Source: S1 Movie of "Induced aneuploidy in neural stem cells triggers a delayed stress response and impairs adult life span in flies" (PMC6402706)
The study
The authors built a heat-shock system in Drosophila larvae to disturb chromosome segregation for a short time. Heat shock (37°C, 45 min) induces TEV protease, which cuts a cleavable RAD21 subunit of cohesin, the complex that holds sister chromatids together. The same heat shock induces Gal4, which drives a TEV-resistant RAD21 designed to replace it.

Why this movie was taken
It is part of the basic test of the system, following a single neuroblast (neural stem cell) in a dissected third-instar larval brain through its first and second mitoses after heat shock. The histone H2AvD-mRFP1 marks chromatin and is shown in grey. Single panel, after a title card; live spinning-disc confocal, one frame every 3 min. The printed clock runs from about 90 to 351 min; what its zero refers to is not stated. No scale bar is given. The exact full genotype of this animal is not stated.

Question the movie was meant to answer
How do the chromosomes behave in each filmed division after heat shock, and do the divisions differ?

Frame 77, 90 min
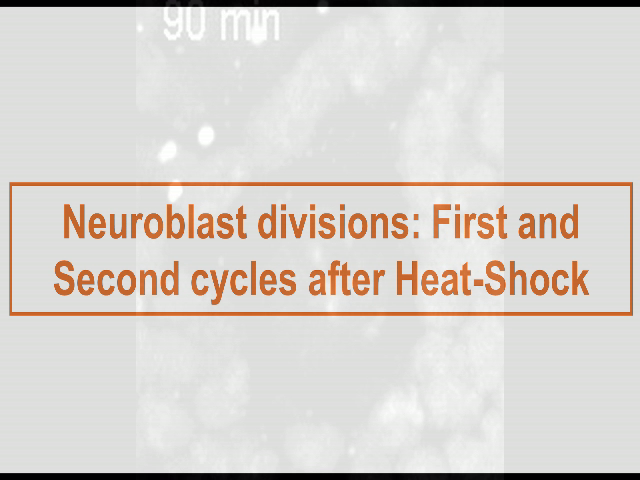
The subject is a larval brain neuroblast, a large stem cell that normally divides asymmetrically every hour or two, renewing itself and budding off a small ganglion mother cell. Before each mitosis, cohesin rings hold the replicated sister chromatids together. This lets sister kinetochores attach to opposite spindle poles and pull against each other, and the spindle checkpoint delays anaphase until they do. Separase then cuts RAD21 and the sisters part together. Here, heat-induced TEV protease should open the rings prematurely, so sisters would lose their partners before anaphase and could be distributed at random. The TEV-resistant RAD21 arrives more slowly, through Gal4, and can build useful cohesion only when loaded before or during S phase. The experiment therefore asks whether a damaged first division is followed by one with restored cohesion.

At clock 90 min the title card still veils the tissue. H2AvD-mRFP1 faintly marks rounded neighbouring nuclei around a large, chromatin-poor central area, probably including neuroblast cytoplasm, with a broad, diffuse band of signal along its upper side. I see no clear condensed chromosomes or metaphase plate there, but the overlay prevents me from staging the cell. A few compact bright bodies off to one side may be condensed, dying nuclei. Cohesin itself is unlabelled, so its state must be inferred from how the chromosomes behave.

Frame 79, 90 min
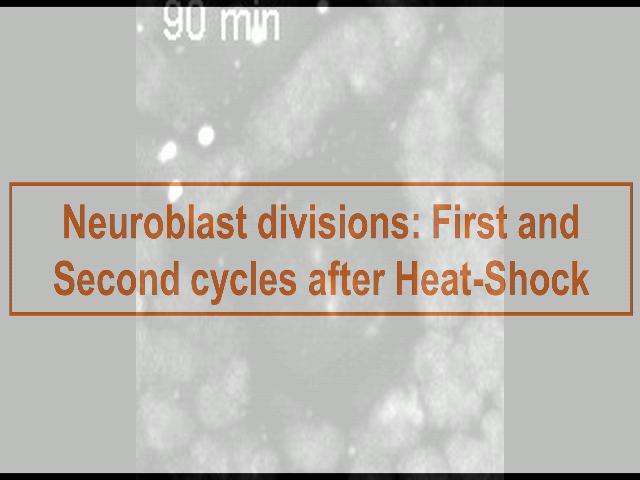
No biological time has passed: the clock still reads 90 min, and the H2AvD-mRFP1 pattern only looks stronger because the title card is fading. The neighbouring cells now show more clearly as rounded nuclei with diffuse chromatin, consistent with interphase, packed around the large chromatin-poor area.

The earlier note saw no clear condensed chromosomes in that area. That still holds for a metaphase plate, but a few small, faint H2AvD-positive specks are now visible inside it, partly behind the lettering. If they belong to the neuroblast, they could be condensed chromosomes or separated chromatids lying apart in a cell that has already entered mitosis, as expected if TEV protease has opened the cohesin rings. They could equally be out-of-focus chromatin or debris. One still moment cannot decide this; movement of the specks between spindle poles would favour lost cohesion.

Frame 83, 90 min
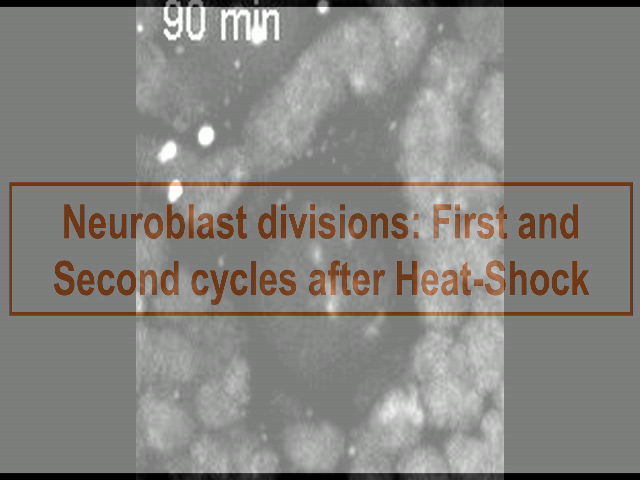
The system has not moved on: the clock still reads 90 min and only the title card is fading. The clearer view does change how I would stage the neuroblast. The small H2AvD-positive specks now appear to sit within a faint, rounded haze of chromatin, surrounded by a darker rim that is probably cytoplasm. This looks more like a large nucleus in interphase or very early prophase, with its DNA spread through a big volume and so much dimmer than in the small neighbouring nuclei. The specks could then be compact heterochromatin, such as clustered pericentromeric DNA, or the first condensing chromosome regions.

The earlier suggestion that they are chromatids already scattered in mitosis is therefore less likely, though the lettering still hides part of the cell. If the cell has not yet entered mitosis, lost cohesion would not be readable from the chromatin, because sisters can be judged apart only once they condense and the spindle pulls on them.

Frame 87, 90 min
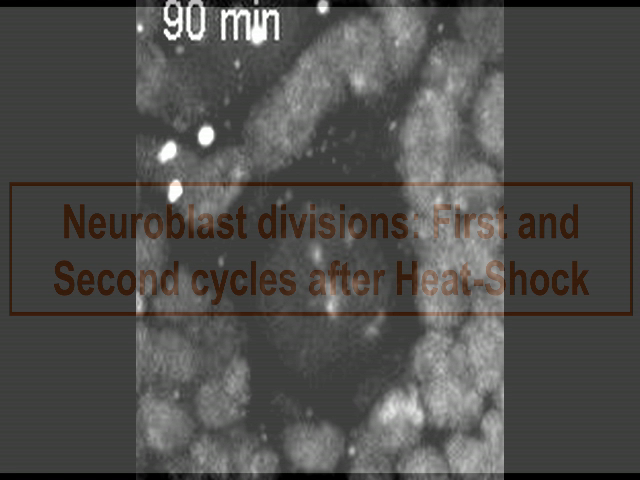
The neuroblast is still at the same instant, clock 90 min, so nothing biological has happened; only the title card has faded further. The clearer view supports the staging in the last note: H2AvD-mRFP1 fills a large, round, faint nucleus with a few brighter foci inside it, set in chromatin-free cytoplasm. That fits interphase or very early prophase, before chromosomes have condensed into separate bodies. The foci are probably compact heterochromatin.

The small, brighter nuclei crowded around the cell are probably its earlier progeny and other cortical neurons or ganglion mother cells, though lineage is not marked here. Their chromatin is packed into less volume, which would explain why they outshine the neuroblast.

This makes a useful starting point: if the cell is still before mitosis, its first division after heat shock should be filmed from the beginning. Whether TEV protease has already opened its cohesin cannot yet be told.

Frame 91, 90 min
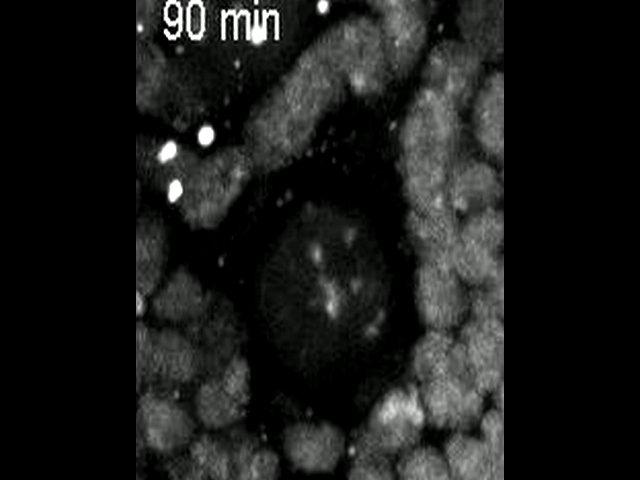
The neuroblast is still at clock 90 min, so no biological time has passed, but with the title card gone it can be staged with more confidence. H2AvD-mRFP1 fills a large, faint, round domain with a fairly clear edge, surrounded by dark cytoplasm, which supports an intact nucleus in interphase or early prophase. About five brighter foci, two of them elongated, lie towards one half of the nucleus. They are probably heterochromatin or chromosome segments starting to condense. In other fly cells, pericentromeric DNA often clusters on one side of the nucleus, which could explain the bias.

One nucleus next to the neuroblast is brighter and coarser than its neighbours. It may belong to a ganglion mother cell condensing its chromatin, but a single time point cannot show this. Cohesin loss remains untested until the neuroblast's chromosomes condense and meet a spindle.

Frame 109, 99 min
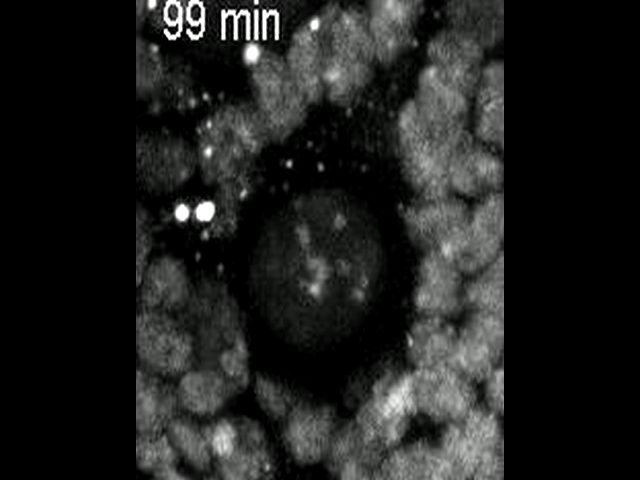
The neuroblast is still before mitosis: over these 9 minutes H2AvD-mRFP1 keeps filling one large, round nucleus, whose sharper edge against the dark cytoplasm suggests an intact envelope. Its brighter foci largely keep their relative positions, as expected for heterochromatin held in a nucleus rather than chromosomes moved by a spindle. The central focus now looks more lobed, with a faint strand toward its neighbour. This could be early condensation, but a slight turn or focus shift would look the same. TEV protease may already have cut cohesin, but without spindle pulling this would not show.

The very bright bodies beside the neuroblast rearrange markedly every 3 minutes, so my suggestion that they are dying nuclei now looks less likely. They are more probably mobile lysosomes or phagosomes, perhaps in glia, since mRFP1 resists acid and degradation. The bright, coarse neighbouring nucleus becomes more elongated but shows no clear separation into two sets.

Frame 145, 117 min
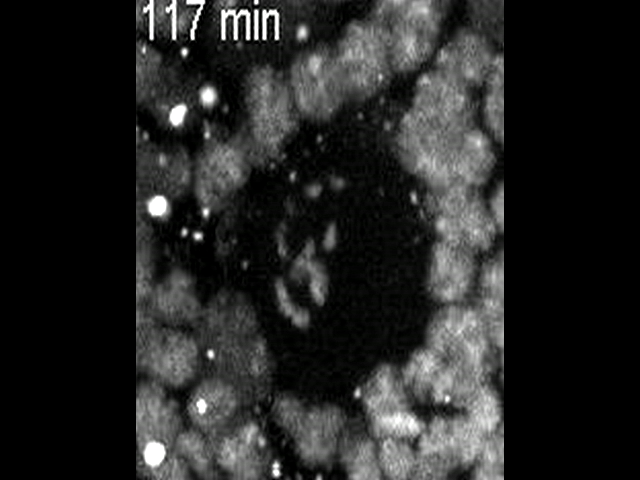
The neuroblast has entered its first filmed mitosis, and its chromosomes fail to stay together. The nucleus keeps its round haze until 105 min, while its foci blur into broader condensing masses. By 108 min the haze and its edge are gone, so the nuclear envelope has probably opened. Some of that haze was probably unbound H2AvD-mRFP1 now diluted in cytoplasm, rather than only spread-out DNA as I suggested earlier. The chromatin-free area also widens, consistent with mitotic rounding.

The chromatin gathers into a lobed mass by 111 min, strings out with a detached piece at 114 min, and by 117 min lies as several separate rods and curved pieces, mostly toward one side. No compact metaphase plate forms at any sampled time.

This fits TEV having opened cohesin, so that single chromatids are pulled by the spindle without an opposing sister. Ordinary prometaphase chromosomes can also scatter briefly, and neither sisters nor spindle are labelled. Continued movement without alignment would strengthen the case.

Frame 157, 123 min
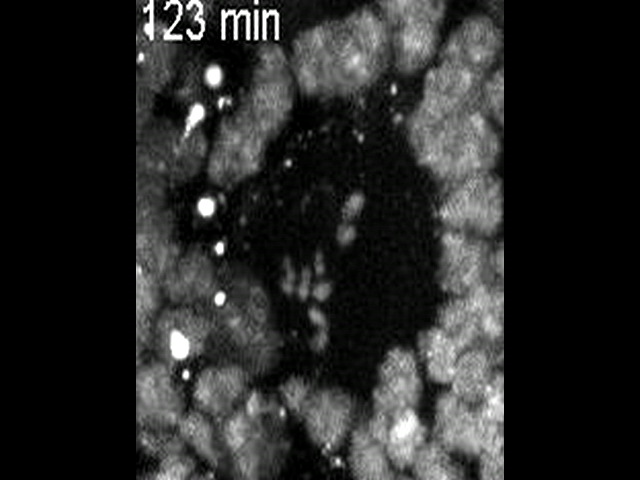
The neuroblast stays in mitosis without building a metaphase plate, and its chromosomes keep changing places. H2AvD-mRFP1 shows the loose cluster of 117 min replaced by a few well-separated bodies at 120 min. By 123 min there is a row of short, roughly parallel rods, with curved pieces below and two others well apart above. Such reshuffling within 3 minutes suggests spindle microtubules are capturing and moving them, although pieces may also leave the imaged plane, so they cannot be counted or tracked individually.

The continued scatter strengthens the case for lost cohesion. A single chromatid has no sister pulling toward the opposite pole, so its attachments lack tension. In other cells, Aurora B releases such attachments and the checkpoint delays anaphase. That is probably happening here: about 15 minutes after apparent envelope opening, the chromatin is still condensed, with no clear anaphase. The parallel rods could be chromatids drawn along the spindle, but whether any are still paired sisters is unresolved.

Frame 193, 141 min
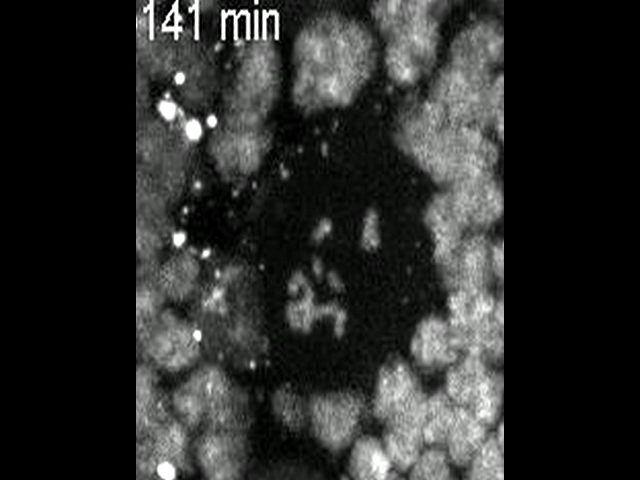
The neuroblast remains held in mitosis with condensed, unaligned chromatin. About 33 minutes after apparent envelope opening, H2AvD-mRFP1 shows neither a metaphase plate nor two sets parting. Fly neuroblasts normally reach anaphase within roughly 10 minutes, so ordinary prometaphase scatter is now a weak explanation. An active spindle checkpoint, responding to chromatids that cannot build tension, is the likely cause of the delay, though no checkpoint protein is labelled.

The chromatin does not spread evenly. A branched, lobed cluster persists in one part of the cell, reshaping every 3 minutes, while isolated rods appear, shift or fade elsewhere; by 141 min two lie well apart from it. Repeated microtubule capture and release could move these pieces, with some leaving the focal plane. The cluster may be chromatids gathered near one spindle pole, arms trailing outward, but the poles are unseen. The parallel rods at 123 min were only a passing arrangement, so they say little about anaphase or sister pairing.

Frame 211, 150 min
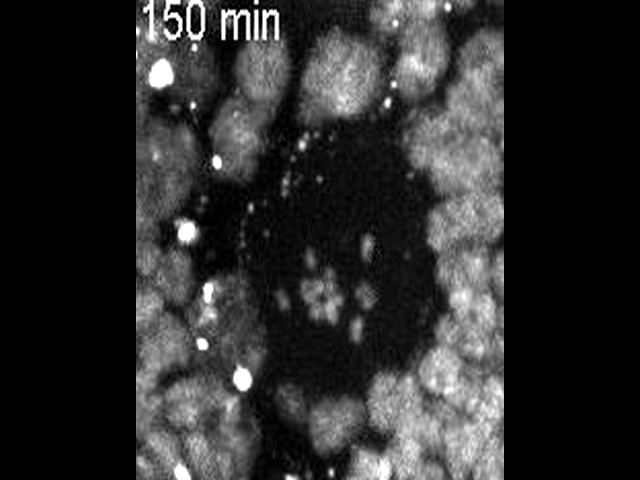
The neuroblast is still held in mitosis about 42 minutes after apparent envelope opening, and its chromatin keeps exchanging between a cluster and scattered pieces. At 144 min H2AvD-mRFP1 shows several short rods spread across the cell beside a smaller cluster. By 147 min most visible chromatin is back in a branched cluster with arms pointing outward, and by 150 min this has become a small rosette around a dark centre, with about five separate pieces nearby. Neither a plate nor two parting sets appears.

The rosette could be chromatids gathered around a spindle pole or the spindle axis seen end-on, with centromeres probably inward and arms outward. Its brief appearance is not evidence of alignment. The continued exchange suggests kinetochores still attach and let go, so the spindle is probably active and the checkpoint unsatisfied.

Small bright puncta line the neuroblast's edge at 150 min, which suits vesicles in a glial sheath around it.

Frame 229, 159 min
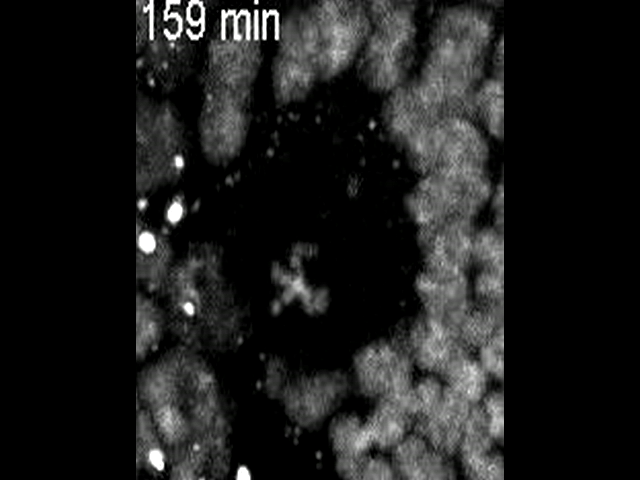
The neuroblast is still arrested about 51 minutes after apparent envelope opening, but more of its visible chromatin now sits in one group. H2AvD-mRFP1 shows the rosette loosening at 153 min into upright arms with separate rods around it. By 156 min it has closed again into a ring around a dark centre, with about four pieces outside. By 159 min the centre has filled and the group is a branched star with arms outward. The ring's return weakens my view that it was only brief: these chromatids probably keep regathering around one spindle pole or the axis seen end-on.

At 159 min the outlying rods are gone except for a faint patch far from the star. They may have been drawn poleward, perhaps an early sign of mitotic exit. This step is a poor test, though, because the recording itself resets: the field jumps by about half a small nucleus and neighbouring nuclei lose about 30% of their brightness, so rods may simply have left focus or fallen below view. The sudden darkening of the cytoplasm probably has the same cause and is not evidence that H2AvD has been taken back into a nucleus. The chromatin has not decondensed, and no second set or furrow shows, so exit is not established.

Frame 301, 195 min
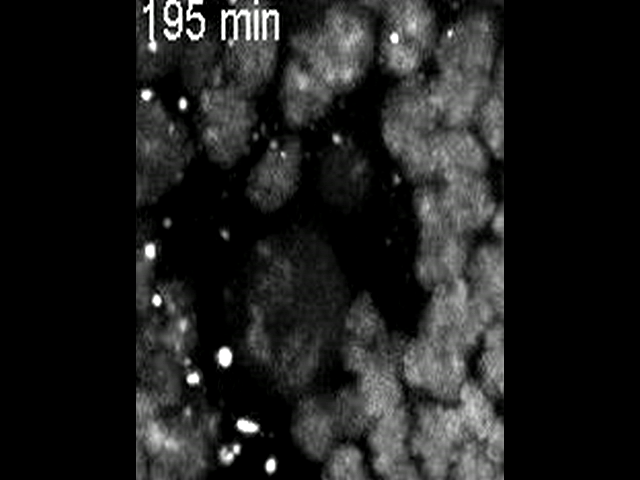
The neuroblast has left mitosis and re-entered interphase. The branched star of 159 min contracts by 162 min into one compact, lobed mass and shifts away from the faint patch opposite, by most of a new nucleus's width, as expected if chromatids were drawn to one pole as the cell exited. By 165 min it is one small, round nucleus with blurred chromatin, so decondensation began within about 3 minutes, after roughly 50 to 57 minutes of arrest. This supports reading the 159-min gathering as early exit. Embryonic cells with TEV-cut RAD21 also arrest only transiently, then decondense abruptly [PMC2258333]; the checkpoint probably gave way here, although nothing in this movie reports it.

The nucleus then nearly doubles in diameter by 183 min, and H2AvD-mRFP1 dims as the DNA spreads through an importing, swelling nucleus. A dense patch persists along one side, probably clustered heterochromatin. A faint round nucleus appears by 174 to 177 min beyond the side of the distant patch, and could be the new ganglion mother cell; the brighter one beside it from 180 min may have drifted into focus. Neither furrow nor lineage is marked, so unequal chromatid inheritance is likely but uncounted.

By 195 min the foci are broader and more dispersed, perhaps reflecting replication or early condensation. Resistant RAD21 loaded during this interphase could restore cohesion.

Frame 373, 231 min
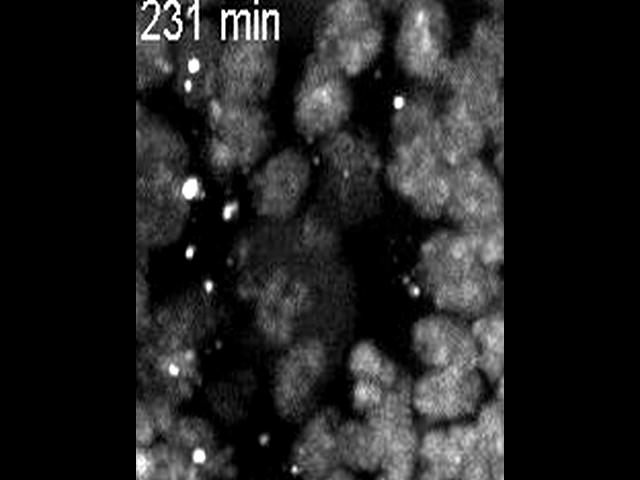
The neuroblast stays in interphase, about 66 minutes after its nucleus reformed. H2AvD-mRFP1 still fills a large, dim domain, with a clear smooth edge through 225 min, and no rods or plate appear. This is the period when replication would let newly made TEV-resistant RAD21 establish cohesion between sisters, though neither replication nor RAD21 is labelled.

From 207 min a brighter, coarse patch lies toward one side of the nucleus. By 231 min the domain is patchier, with another brighter area near its upper edge. This could be early condensation, but a neighbouring nucleus overlapping in depth would look similar, so prophase is not established.

The brighter lower part resolves by 213 to 219 min into a separate, normal-sized nucleus, probably a neighbour. The dispersed foci at 195 min were therefore probably partly that nucleus and are weak evidence for replication or condensation. Of the two nuclei above, the fainter possible ganglion mother cell enlarges slightly, and both remain uncondensed.

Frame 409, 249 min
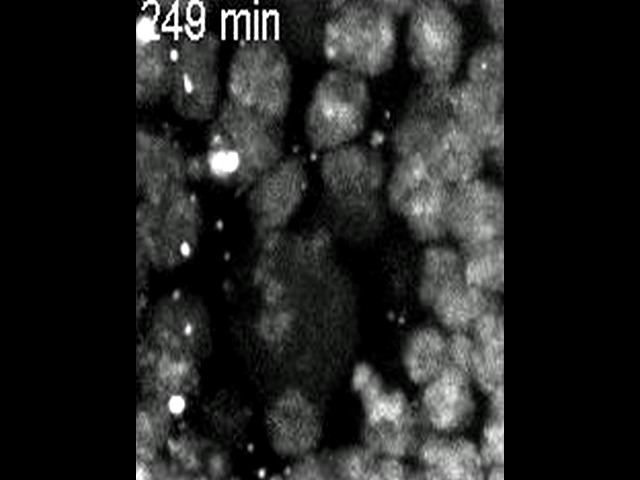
The neuroblast has still not visibly entered its second mitosis, about 84 minutes after its nucleus reformed, but the chromatin within its large nucleus is becoming more uneven. H2AvD-mRFP1 shows the coarse lateral patch of 231 min as lobed through 237 min, then shrinking and breaking up from 240 min. By 249 min a short row of soft-edged foci lies along one side, with smooth haze filling the rest. The patch at the upper edge sharpens to about 243 min, then fades too.

This could be heterochromatin or early condensation in a nucleus preparing for division. A neighbour slipping out of focus could explain the shrinking patch, though less easily the row of foci. In the first division the haze vanished when the envelope apparently opened; its persistence here suggests the envelope is still intact. Restored cohesion therefore remains untested.

The domain also reaches further toward the nucleus below, perhaps through growth or tilt. The faint possible ganglion mother cell nucleus becomes partly covered from 234 min by a brighter nucleus entering from its far side, and remains only as a dim area beneath it, so its own state is now hard to read.

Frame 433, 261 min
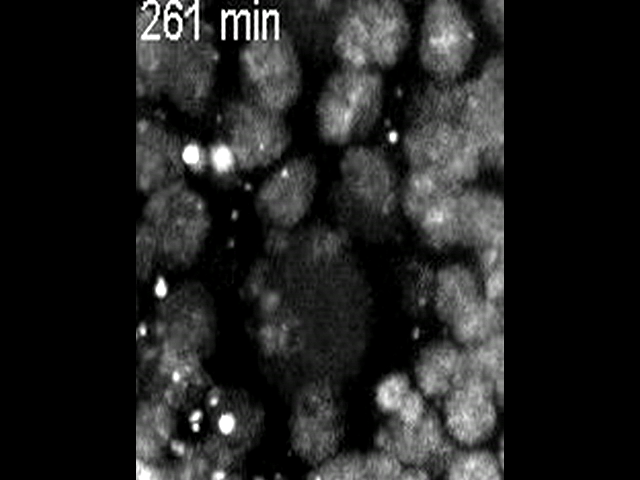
The neuroblast is still in its second filmed interphase or, at most, very early prophase, about 96 minutes after its nucleus reformed. The H2AvD-mRFP1 haze still fills the large oval nucleus and keeps a clear edge against the dark cytoplasm, so the envelope is probably intact. Its foci stay on one side of the nucleus. The row of 249 min merges into a coarse, partly ring-like patch by 255 to 258 min, then separates by 261 min into a compact spot and a granular cluster. This could be heterochromatin beginning to condense, but a small turn or focus shift could also regroup the foci, and no rods have formed. Sister cohesion remains unreadable.

A bright, elongated chromatin body beside the neuroblast gradually rounds into two unequal, touching lobes. This could be a small cell's nuclei after division or a dying nucleus fragmenting; without an earlier plate or visible separation, neither is established. The possible ganglion mother cell nucleus is now only a dim margin under its brighter neighbour, so its stage cannot be judged.

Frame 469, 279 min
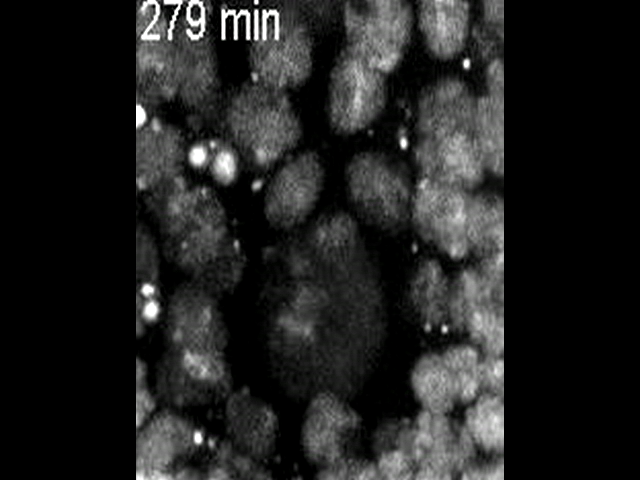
The neuroblast stays out of its second mitosis, now about 114 minutes after its nucleus reformed. H2AvD-mRFP1 still shows the large oval haze with a clear edge, so the envelope is probably intact. The foci along one side string out by 267 min, merge into a coarse patch at 270 min, then shrink into a soft, branched cluster by 279 min. This reversible regrouping, without rods, favours heterochromatin or an overlapping nucleus over steady condensation. Interphase is now long: cultured larval neuroblasts divide about every 1.3 to 1.6 hours [PMC3832664]. Random chromosome loss or gain may be slowing this one, but imaging stress or natural variation could too. Cohesion remains untested.

The bright small body beside the neuroblast becomes one compact nucleus by 267 min, then dims and smooths until it resembles its neighbours. That weakens the dying-nucleus reading and suits chromatin decondensing after a small cell's division, though a focus shift could contribute. The possible ganglion mother cell nucleus can no longer be told apart: the smooth, uncondensed nucleus in its place is the brighter neighbour that slid over it.

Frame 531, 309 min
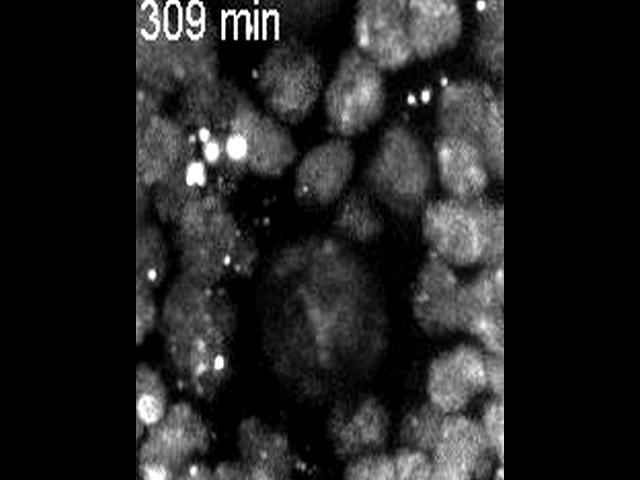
The neuroblast is still in its long interphase, or at most early prophase, about 144 minutes after its nucleus reformed. H2AvD-mRFP1 haze still fills the large nucleus at 309 min, so the envelope is probably intact. The coarse foci line up obliquely at 294 to 297 min, blur at 303 min, then form a soft streak near the nuclear centre, with a patchier rim. This could be early chromosome condensation, but a turn of the nucleus could also bring one-sided heterochromatin to the middle. The streak is not a metaphase plate, because haze still surrounds it, so restored cohesion remains untested.

The bright patch at the nucleus's upper edge, noted since 231 min, separates by 294 min as a small, faint nucleus. It was therefore probably an overlapping neighbour, perhaps another small daughter cell, and part of the earlier oval outline came from it. The neuroblast nucleus now looks rounder. The smooth nucleus beyond it, which covered the possible ganglion mother cell, stays uncondensed; the candidate itself is not visible.

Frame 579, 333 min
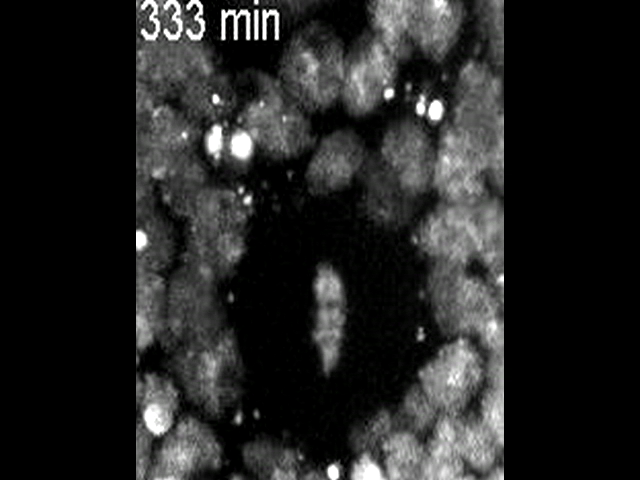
The neuroblast has entered its second filmed mitosis, and this time its chromosomes align. At 318 min H2AvD-mRFP1 has resolved into thick, coiled threads inside a nucleus that still keeps its haze and edge, the first clear prophase of this cycle. The haze is gone by 321 min, so the envelope probably opened between these two times, about 155 minutes after the nucleus reformed. The chromatin then forms a lobed mass with a trailing piece, a cluster of short rods at 324 min, a ragged plate at 327 min and a narrow metaphase plate at 333 min.

The first mitosis made no plate in about 50 minutes; this one made it within about 9. Stable alignment needs sisters held together against opposing pulls, so cohesion has probably been restored, presumably by TEV-resistant RAD21 loaded during the long interphase. Alignment does not mean a normal chromosome set: this cell may carry the unequal inheritance of the first division, and the rods cannot be counted reliably.

The plate's edge points toward the side where the possible ganglion mother cell was last seen and where a faint nucleus shows again by 330 min. Successive neuroblast divisions usually keep nearly the same axis [PMC6138640], so that identification is now weaker unless the spindle turned.

